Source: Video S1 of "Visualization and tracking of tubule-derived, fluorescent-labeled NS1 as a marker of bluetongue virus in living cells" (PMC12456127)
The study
The authors engineer recombinant bluetongue viruses (serotype 1) carrying a fluorescent tag at different sites in NS1, a highly expressed viral non-structural protein known to form tubules, and follow tagged NS1 in infected BSR cells (a BHK-21 hamster cell subclone).

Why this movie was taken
It is the live recording of BTV1-NS1-552eGFP, in which eGFP is added at the C terminus of NS1. Cells were infected for 12 h before imaging; the caption lists no drug. Green is NS1-eGFP; blue is Hoechst 33342, used to label nuclei; the grey layer appears to be transmitted light. Single panel, laser scanning confocal, 37°C and 5% CO2. One image every 20 min, 8 frames, printed clock 0 to about 2 h 20 min, counted from the start of the recording. Scale bar 20 µm.

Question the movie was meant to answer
Where is tagged NS1 in infected living cells, and does its distribution or amount change over time?

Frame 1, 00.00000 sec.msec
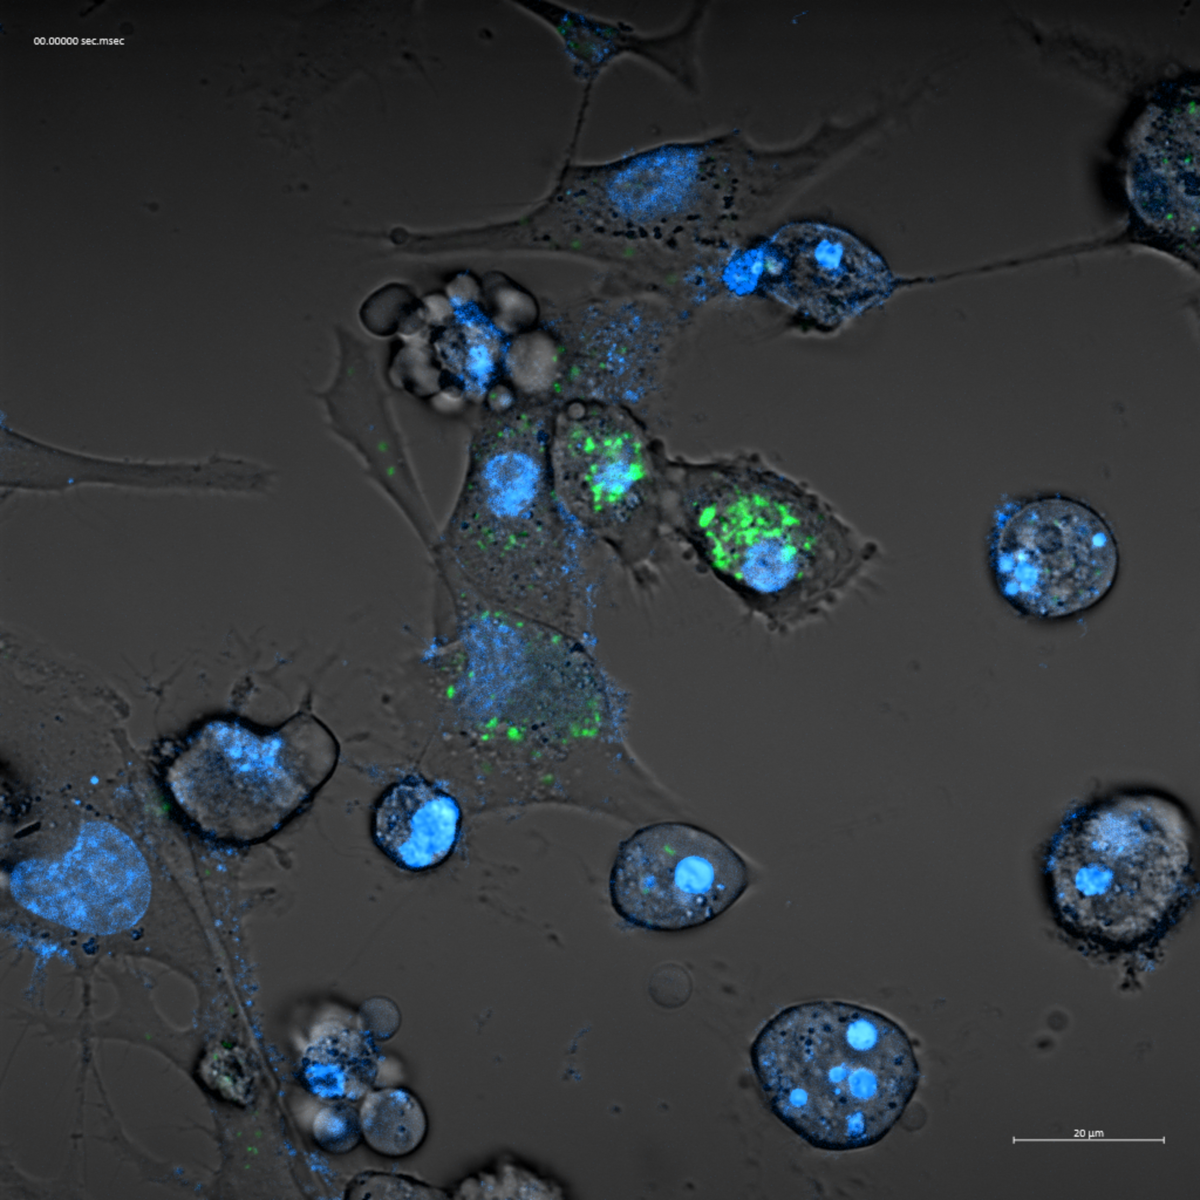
Bluetongue virus, a double-stranded RNA virus, replicates in the cytoplasm, where infected cells make large amounts of NS1. From other work, NS1 assembles into tubules about 50 nm wide and promotes viral protein synthesis. Here eGFP on NS1's C terminus reports where the protein accumulates in living BSR cells, and the recording asks whether that pool grows, moves or reorganises from 12 h after infection.

NS1 load already differs greatly between cells. Two neighbouring cells hold dense, irregular NS1 clumps crowded around their nuclei, while adjacent flat cells carry scattered small foci and others almost none. The clumps lie mainly in the cytoplasm; where they overlap the nucleus in one cell, NS1 may simply sit above or below it. Single tubules are too thin to resolve, so each clump is probably a tubule bundle or another NS1 assembly. The uneven load could reflect asynchronous infection or different viral doses.

Many cells are dying: they have rounded up, their Hoechst-stained chromatin is condensed into compact masses or separate balls, and some have swollen blebs, as in apoptosis. Bluetongue virus is known to trigger apoptosis in mammalian cells, but most of these cells show little NS1, so this frame cannot establish that infection killed them.

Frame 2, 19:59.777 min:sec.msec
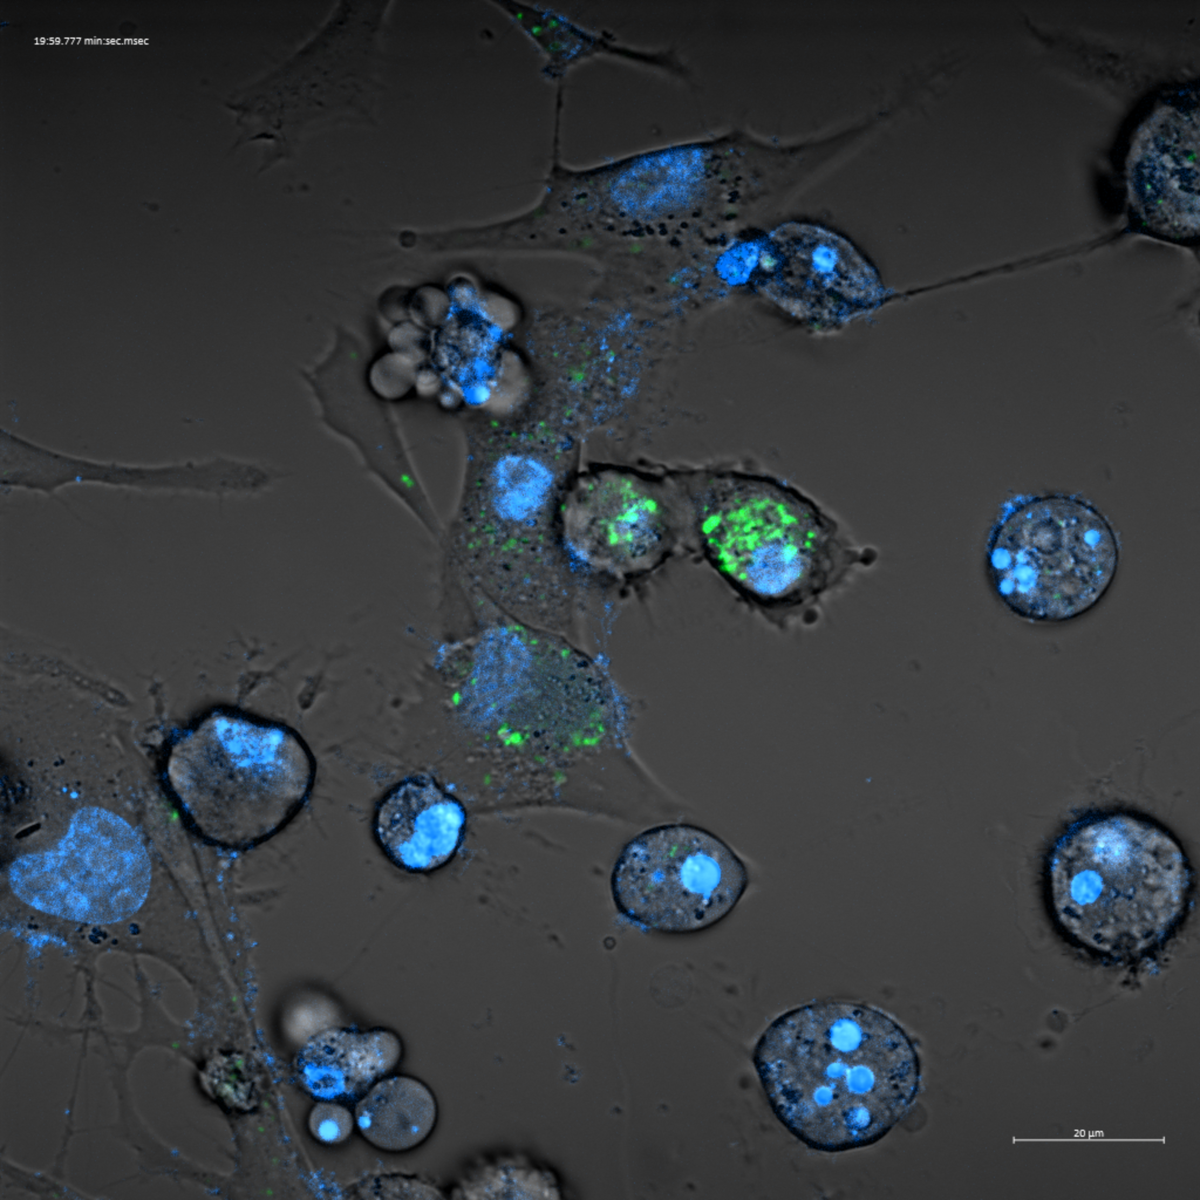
The two cells with the most NS1 are contracting. The left one has gone from elongated to nearly round and shifted along its neighbour, while the right one has drawn in much of its broad, spiky margin and its terminal knob now stands out on a narrower tip. Loss of adhesion with actomyosin contraction probably drives this. It could be early virus-induced damage, but neither nucleus has broken into condensed balls, so death is not established.

NS1 stays in coarse perinuclear clumps as these cells change shape. The clumped area is unchanged in the right cell, near 51 µm², but falls from about 21 to 13 µm² in the left, where rounding may have carried some out of the focal plane, so this need not mean NS1 loss. In the flat cell below, the larger NS1 clumps keep nearly the same arrangement around the nucleus, suggesting stable, slow-moving assemblies. No clear overall NS1 gain is visible in 20 min.

At the upper edge, an NS1-bearing cell body joined to the upper flat cell by a thin strand has begun to retract: its fan-shaped arm has narrowed to a shaft. Among the dying cells, blebs reshape and one rounded cell has lost its large side bulge, so their membranes remain mechanically active or are still swelling and collapsing.

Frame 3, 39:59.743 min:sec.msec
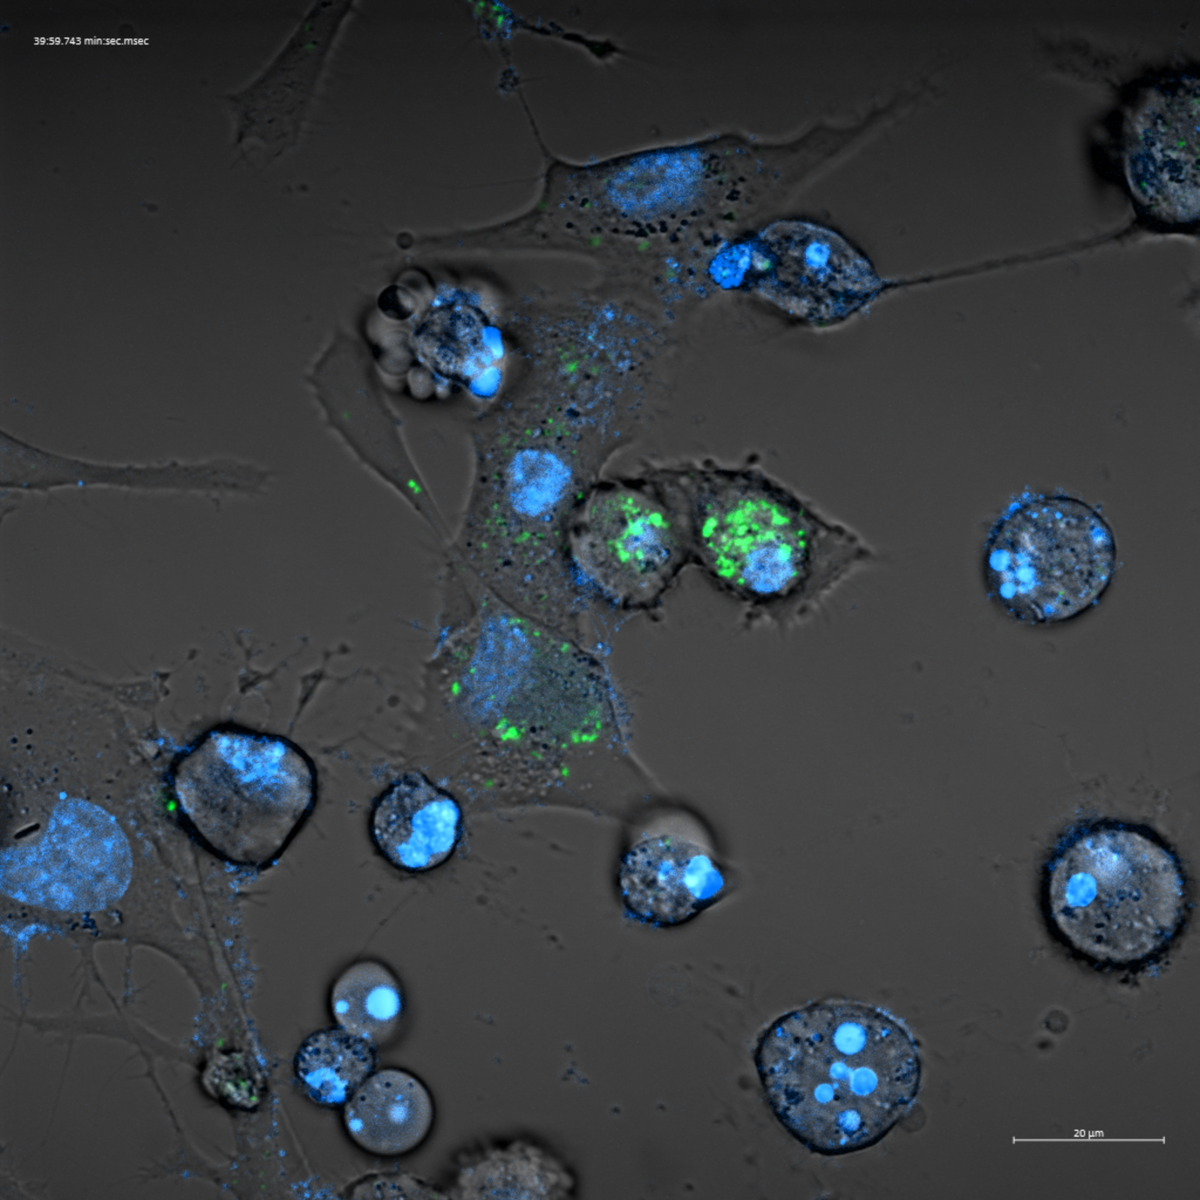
The two NS1-rich cells have not gone on to collapse. The left one is slightly broader, and the right one has lost its terminal knob and keeps a thin, pointed margin, while both nuclei remain uncondensed. This weakens the idea that their contraction was an early step of death; it may be reversible shape change. Their NS1 stays in coarse perinuclear clumps without a clear gain. The flat cell below keeps its clump pattern for at least 40 min, but its clumps now cover about 15 µm², against 11 at the start, so NS1 may be accumulating there.

The NS1-bearing body at the upper edge is pulling away: its arm has shrunk to a thread with a bulb at the tip, and the body has moved outward along the strand, as expected when adhesions release.

Apoptosis-like breakdown advances elsewhere, in cells with little NS1. The smooth rounded cell below the flat cell has shrunk its granular body and pushed out a large clear bleb, with its chromatin now in bright masses at one edge. Cortical detachment under internal pressure probably drives this. The grape-like cell's chromatin has also gathered into compact lumps, and the fragmenting cell at lower left now has two large round bodies holding chromatin balls, although one may simply have come into focus.

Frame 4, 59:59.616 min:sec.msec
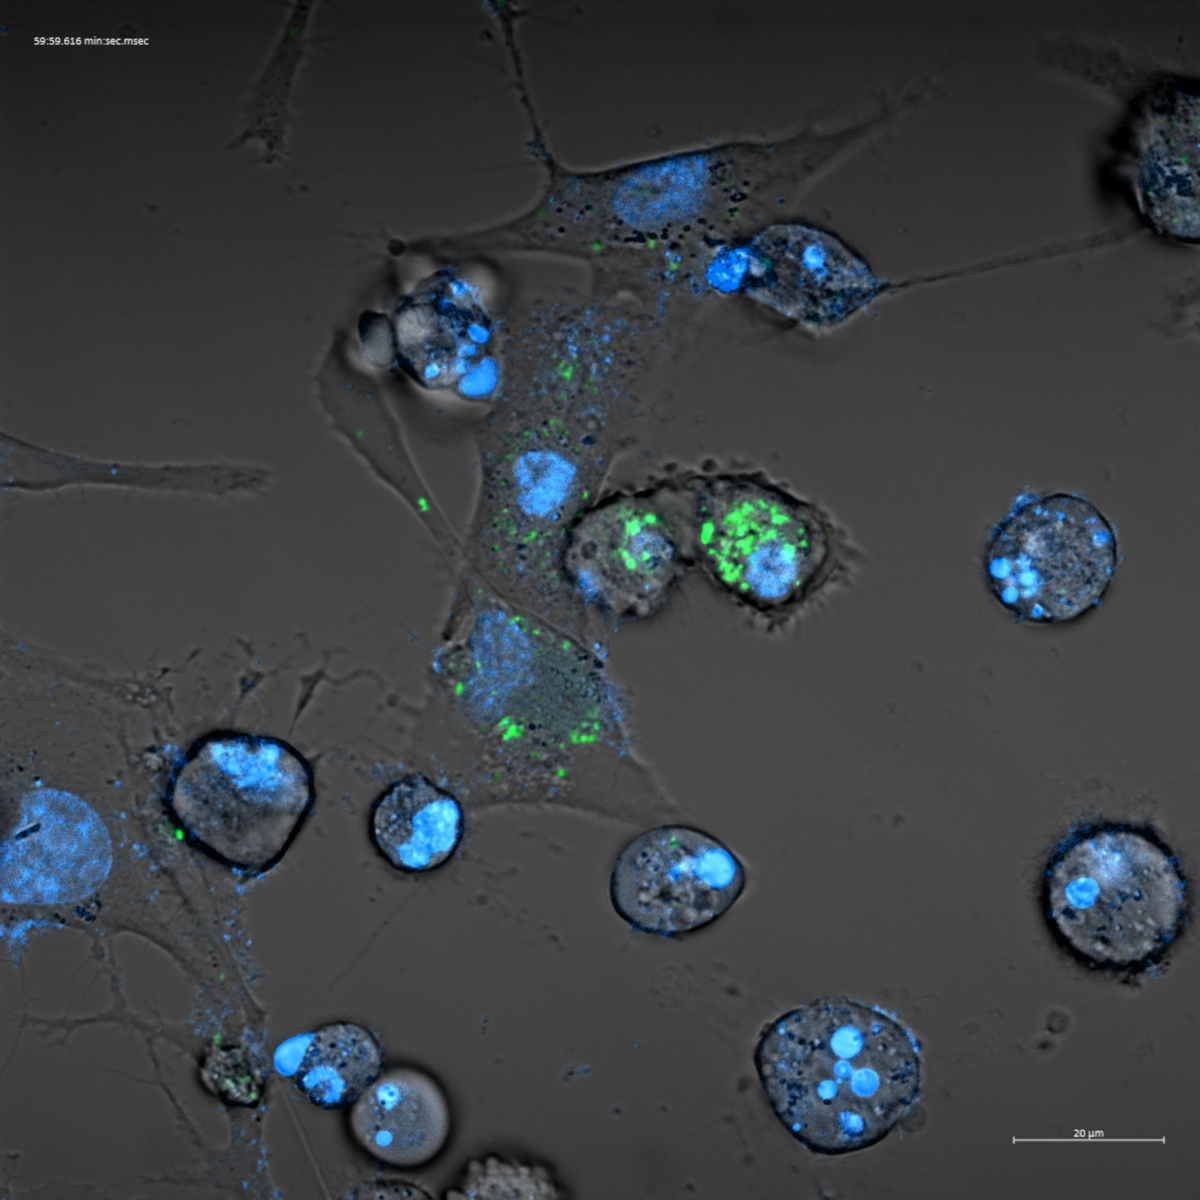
The right NS1-rich cell is contracting again: it has drawn in its pointed margin and is now nearly round, with short spikes that are probably retraction fibres. The left cell stays rounded. Both nuclei remain uncondensed, so an hour of recording shows cycles of shape change without clear death, although early virus-induced loss of adhesion remains possible. Their NS1 is still in coarse perinuclear clumps, with small rearrangements in the left cell but no convincing gain. The flat cell below holds its clump pattern, further supporting slow-moving assemblies.

One compact NS1 focus in that flat cell's long arm behaves differently: it has moved about 2.6 µm toward the cell body, after about 1 µm in the previous interval, while the arm stays spread. This could be transport along the arm or drift with its cytoplasm. At the upper edge, the retracting body's arm has gone and nearly all of the body has left the field.

Dying cells remain mechanically active. The rounded cell below the flat cell no longer has its clear bleb and is now a smooth oval, so the bleb probably retracted or merged with a swelling body. The grape-like cell has fewer blebs, and its chromatin lies in more separate lumps. In the lower-left fragmenting cell, one chromatin-bearing body is gone and a chromatin-filled bulge has appeared beside the granular body; detachment or rotation could explain this.

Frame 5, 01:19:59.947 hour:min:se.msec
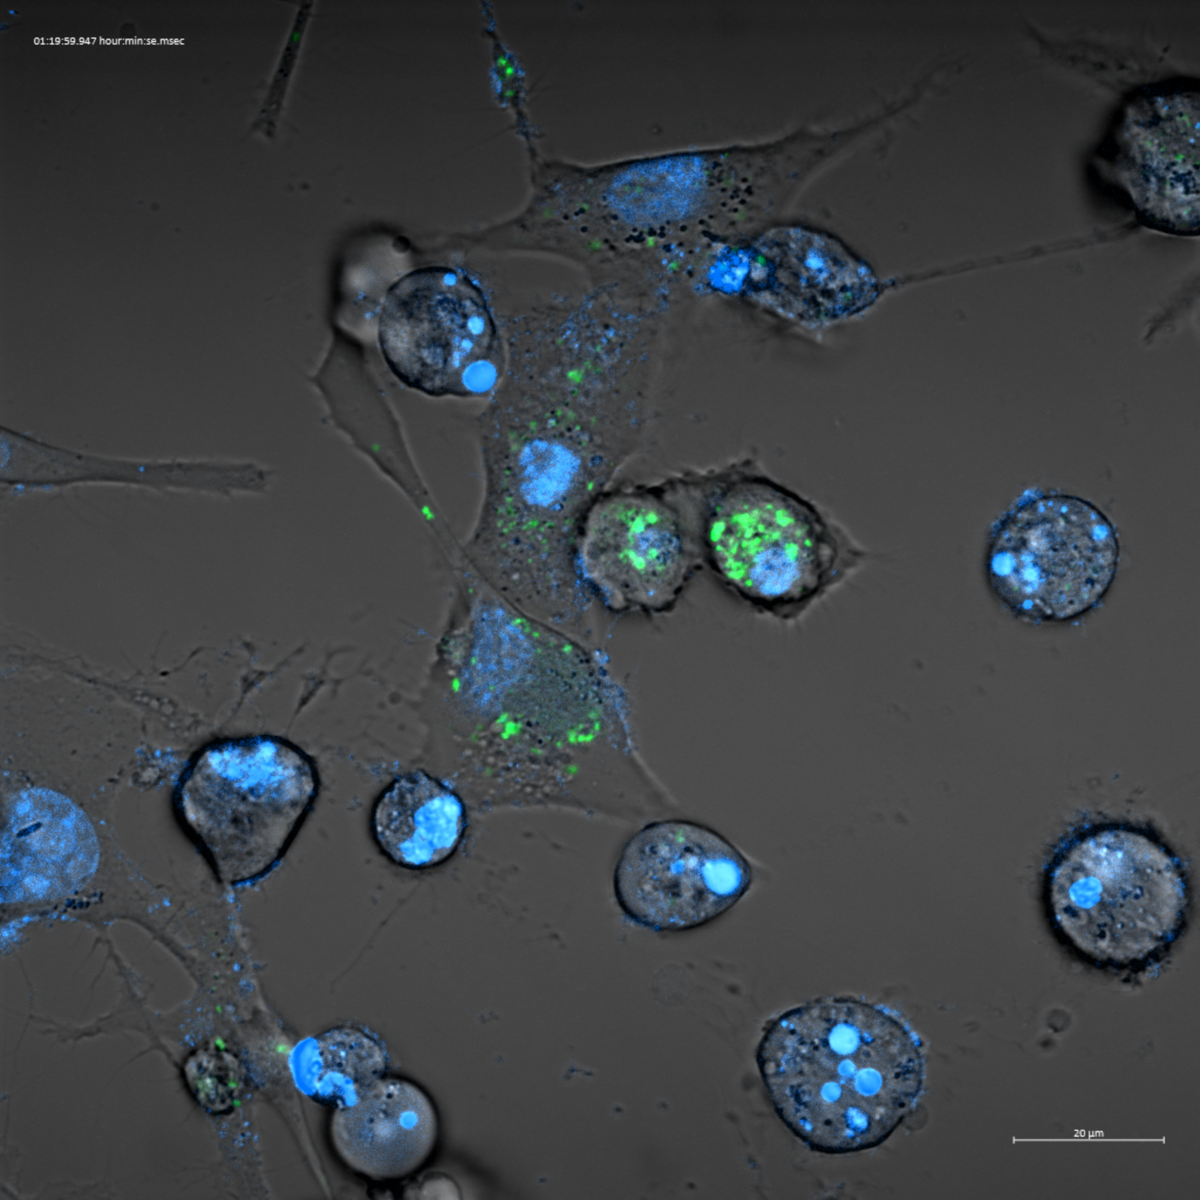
The grape-like dying cell has lost its grape-like outline: its blebbed surface has merged into a smooth sphere with a pale, out-of-focus bulge on one side, and its chromatin now forms discrete round balls. Swelling as the cortex fails could explain this, perhaps a shift from active blebbing to membrane breakdown, though no dye here tests membrane integrity. In the lower-left fragmenting cell, the clear body has enlarged and the chromatin-filled bulge is reshaped against the granular body. In the thin cell beside it, NS1 foci have become brighter and larger, from about 1 to 3 µm² in total, so NS1 may be accumulating there.

The right NS1-rich cell has spread a thin pointed margin again and the left remains rounded, both with uncondensed nuclei, supporting reversible shape change. The left cell shows slightly more NS1 around its nucleus, but a focal shift could account for that; the right cell and the flat cell below largely keep their clump patterns. The compact NS1 focus in the flat cell's long arm moves about 1 µm farther inward.

A swelling carrying NS1 foci, previously at the edge of view, now sits roughly 9 µm farther along the strand toward the upper cell. It is probably part of the NS1-bearing body that withdrew earlier; it is several micrometres wide, so the swelling itself has slid, carrying its NS1, rather than single foci being transported.

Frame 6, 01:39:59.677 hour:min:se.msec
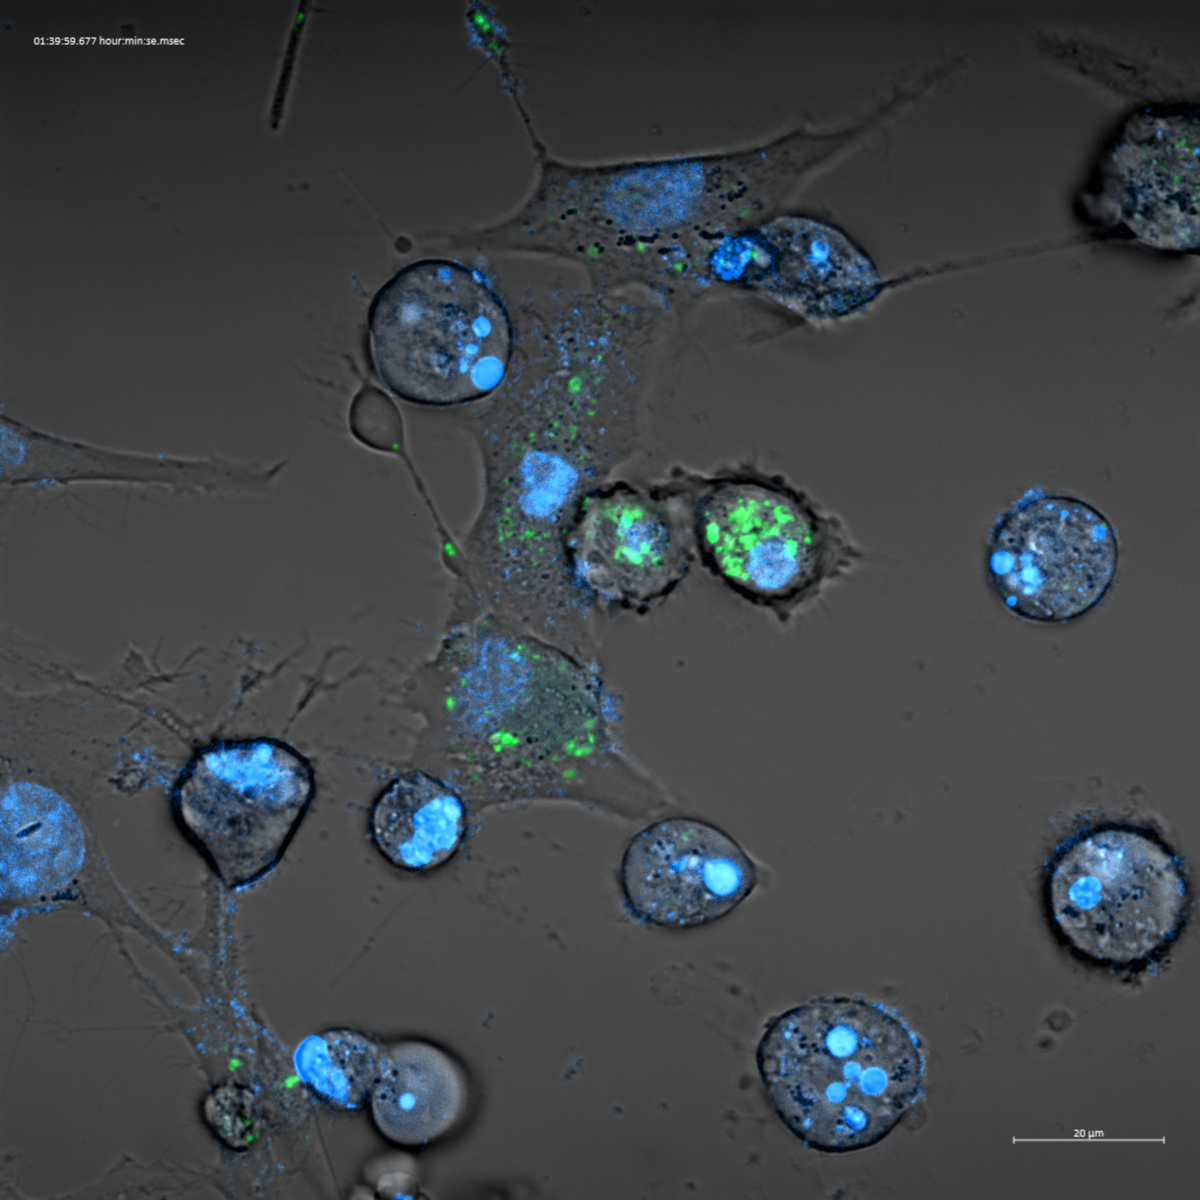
The flat cell with large NS1 clumps is pulling in the far end of its long arm, beside the grape-like dying cell. The broad end has collapsed into a rounded bulb on a thin thread, as expected when adhesions release and cytoplasm drains or beads along a process. Its brightest NS1 focus now sits about 6 µm closer to the cell body, within a small swelling. The retracting arm may have helped carry it, but the focus had already been moving inward while the arm was spread, so directed transport is at least as likely. The cell's larger clumps keep their broad arrangement. On the upper strand, the NS1-bearing swelling has moved back outward by about 7 µm, so the earlier shift was not steady one-way movement.

The grape-like cell has widened from roughly 15 to 19 µm while its pale bulge disappeared, so the bulge may have merged into a swelling body. Its chromatin balls persist, consistent with late apoptotic breakdown.

The two NS1-rich cells keep uncondensed nuclei and coarse clumps. The right one keeps its pointed margin, without convincing NS1 gain. NS1 foci do increase in the flat cell beside the left one, from about 3.4 to 5.1 µm² in total, and beside the lower-left fragmenting cell.

